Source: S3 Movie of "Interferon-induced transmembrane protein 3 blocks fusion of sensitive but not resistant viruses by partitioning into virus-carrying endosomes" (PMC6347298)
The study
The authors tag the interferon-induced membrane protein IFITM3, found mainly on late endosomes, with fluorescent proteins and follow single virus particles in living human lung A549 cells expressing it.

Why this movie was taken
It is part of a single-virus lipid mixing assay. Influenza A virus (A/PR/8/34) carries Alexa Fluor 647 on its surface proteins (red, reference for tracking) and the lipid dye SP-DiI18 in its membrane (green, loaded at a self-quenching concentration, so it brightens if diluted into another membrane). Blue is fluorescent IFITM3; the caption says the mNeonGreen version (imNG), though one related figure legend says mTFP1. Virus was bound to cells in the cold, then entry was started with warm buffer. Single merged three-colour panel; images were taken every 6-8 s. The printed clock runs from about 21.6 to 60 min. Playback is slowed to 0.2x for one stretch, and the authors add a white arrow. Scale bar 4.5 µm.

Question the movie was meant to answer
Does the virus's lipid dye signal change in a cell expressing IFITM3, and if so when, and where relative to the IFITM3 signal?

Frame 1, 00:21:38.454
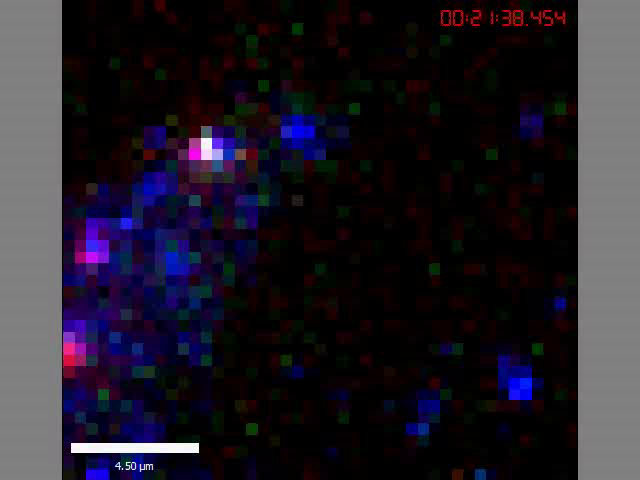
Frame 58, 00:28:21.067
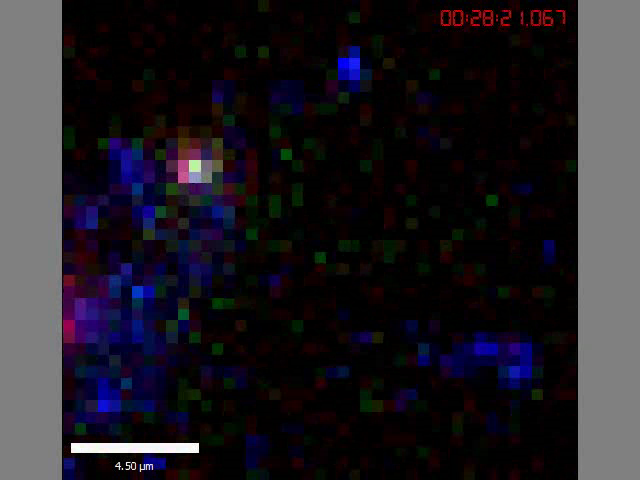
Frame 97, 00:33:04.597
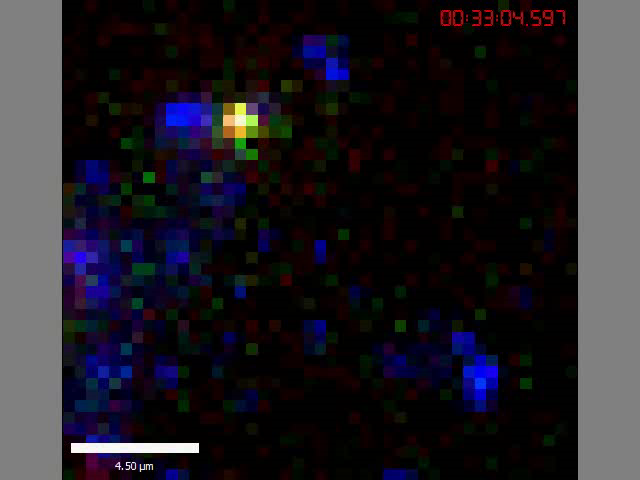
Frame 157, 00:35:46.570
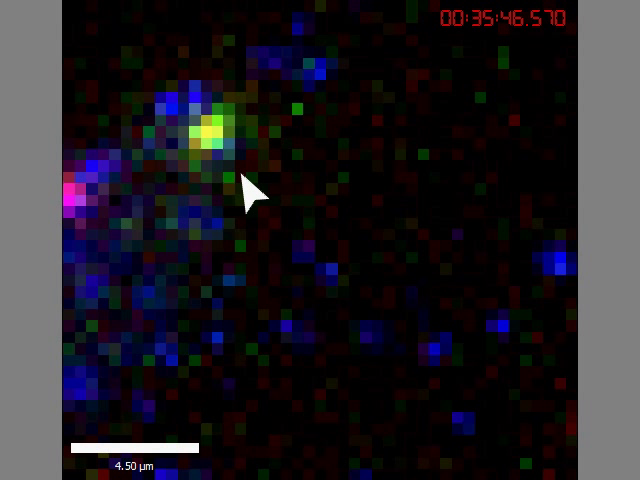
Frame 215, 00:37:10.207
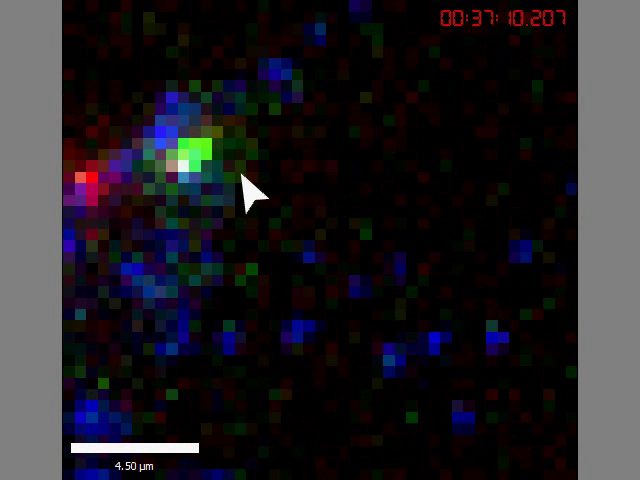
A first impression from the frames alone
IFITM3 drops out of the virus core as its lipid dye dequenches, and the order may matter. Seen: from 21.6 to about 24.5 min the virus core holds IFITM3 together with Alexa 647 and SP-DiI18. The core is already poor in IFITM3 in single views at 27.7 and 29.3 min, regains it at 30.8 min, and is largely without it at 32.4 min and through the steep rise at about 33-35 min, when IFITM3 lies beside it. The earlier notes put the fall at about half. Established: other work cited in the notes found that IFITM3 leaves lipid mixing intact, or raises its frequency, and acts later. Inference: lipid mixing may have proceeded in a patch or moment of low IFITM3, with IFITM3 sorted away or its endosome undocked. Alternatively, hemifusion itself may rearrange the membrane and displace IFITM3. The notes record both trends but do not test which one leads. This is one particle, so chance timing is possible.

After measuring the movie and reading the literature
IFITM3 leaves the virus as dye release quickens
In the one flu virus filmed (1 of 1), the signal of the antiviral protein IFITM3 on the virus roughly halves and lies mostly beside it from nearly the same minute that the virus's lipid dye starts to brighten fast, but the order cannot be told and the dye brightens quickly again when IFITM3 returns.

What cannot be tested comes first. Only one movie shows IFITM3 and lipid dye together, with one dequenching particle, so whether IFITM3 loss leads, follows or merely accompanies lipid mixing cannot be decided, and the lag tests are unstable.

What is seen, in 1 of 1 particle: IFITM3 signal sits on a flu virus for about ten minutes, with fluctuations. At about 32.3 min it falls by 35-50%, depending on the measure, and bright IFITM3 lies beside the virus. At 32.5 min the dye changes from slow to roughly eightfold faster brightening. The reader was right that the core is IFITM3-poor during the steep rise, but not that it was already lost at 27.7 and 29.3 min, when the IFITM3 peak was still on the virus. The core is never empty before 54 min.

Gross artefacts are unlikely: the reference label is steady, colours register, and free IFITM3 spots hardly show in green. Against that, free spots dim modestly at 34-41 min, so part of the later low stretch could be optical.

Order: confidence intervals overlap (31.8-33.1 and 32.1-32.9). The dye had already crept up unevenly with IFITM3 present, and the paper's fit starts at about 28 min. 'IFITM3 leaves, then mixing begins' fails here; 'mixing accelerates as IFITM3 leaves' survives for this particle.

Evidence against a causal reading: the dye rises again at about 760 units per min as IFITM3 returns at 38.3-39.8 min, with some red rise, and S2C plots a similar step. Falls of similar or larger size recur at 41.0 and 49.5 min; they show such falls are common, not that they lack effect, because the dye had plateaued. Random coincidence within half a minute is 9-12%, neither negligible nor likely. Evidence for it: the one large fall within dequenching matches the acceleration, and one zero-lag test reached p 0.039.

The likeliest account, inferred, is transient overlap with mobile IFITM3-rich endosomes. Sorting within one endosome or displacement by hemifusion cannot be resolved with 0.4 um pixels. IFITM3 did not drop at content release in S8 (1 event, AmphoB), and S12 was unscorable; S5 is near saturation and a weak control.

The paper plots this trace in Fig 2F without remarking on the fall in the passages read, and describes transient IFITM3 overlap before pseudovirus fusion. I found no paper aligning IFITM3 loss with dye rate. The deciding test is the authors' 21 IFITM3+ tracks aligned to maximum dye slope.

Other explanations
(a) IFITM3 sorted away or endosome undocked, permitting faster lipid mixing, about 10%. For: near-simultaneous breaks (blue 32.2-32.4, dye 32.5 min). Against: dye was rising earlier with IFITM3 present and rose fast again as it returned; overlapping intervals leave order open.
(b) Hemifusion or membrane merger displaces IFITM3, about 7%. For: slow dye rise precedes the fall, and the correlation minimum has blue lagging (not significant). Against: displacement over 1 um, far larger than a hemifusion site (established knowledge); IFITM3 returns 6 min later; in S8 it persists through content release (1 of 1, AmphoB, pseudovirus).
(c) One endosome with a lateral IFITM3 domain or tubule beside the virus, about 11%. For: neighbour stays within 0.6-2.2 um for most of 6 min. Against: weak co-motion; the tracked neighbour is 3.7-4.9 um... in native tracking units converted, at the last two points.
(d) Focus, brightness, channel lag or bleed-through, about 7%. For: free-spot blue also dips at 34-41 min. Against: that dip is later than the 32.3 min fall; steady AF647, small colour offset, dark green in free spots.

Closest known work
Nearest, opened: PMC6347298 (source). It plots this trace in Fig 2F and describes transient pseudovirus overlap with IFITM3 followed by fusion without detectable IFITM3 (S6, S7). Left as new: only the measured near-coincidence of the IFITM3 fall with the faster dye phase, in 1 particle. Others opened in passages: PMC3974867, slow IAV dye dequenching with or without IFITM3, IFITM3 not imaged live in the passages read; PMC13098200, CsA moves IFITM3 to intraluminal vesicles, by EM, no dye timing; PMC6631848, IFITM3 clusters on virus-containing endosomes, calls for live imaging; PMC11730294, IFITM3 inhibits homotypic late-endosome fusion, which could fit contact without merger; PMC13548035, review saying IFITM3 abundance at fusion sites still needs measuring. Abstract only: PMC4455132, membrane proteins often excluded from contact sites during fusion; model membranes.

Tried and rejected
Cross-correlation of IFITM3 with dye rate: over 21.7-38.2 min zero-lag r -0.41, p 0.10, minimum r -0.72 with blue lagging 1 min, p 0.077. Over 21.7-41 min the zero-lag value is -0.42, p 0.039 (in favour of a link), but its minimum is p 0.44; over 21.7-54 min r 0.02, p 0.53; over 28-41 min r -0.29, p 0.20. Not stable, and uncorrected for several windows. My first S5 track locked on the scale bar and was redone. Track after about 54 min unused because another red particle crosses. S1 not used to judge slow-then-fast kinetics (gaps). Not run: S7 quantification; 3D distance; test on raw unclipped data.

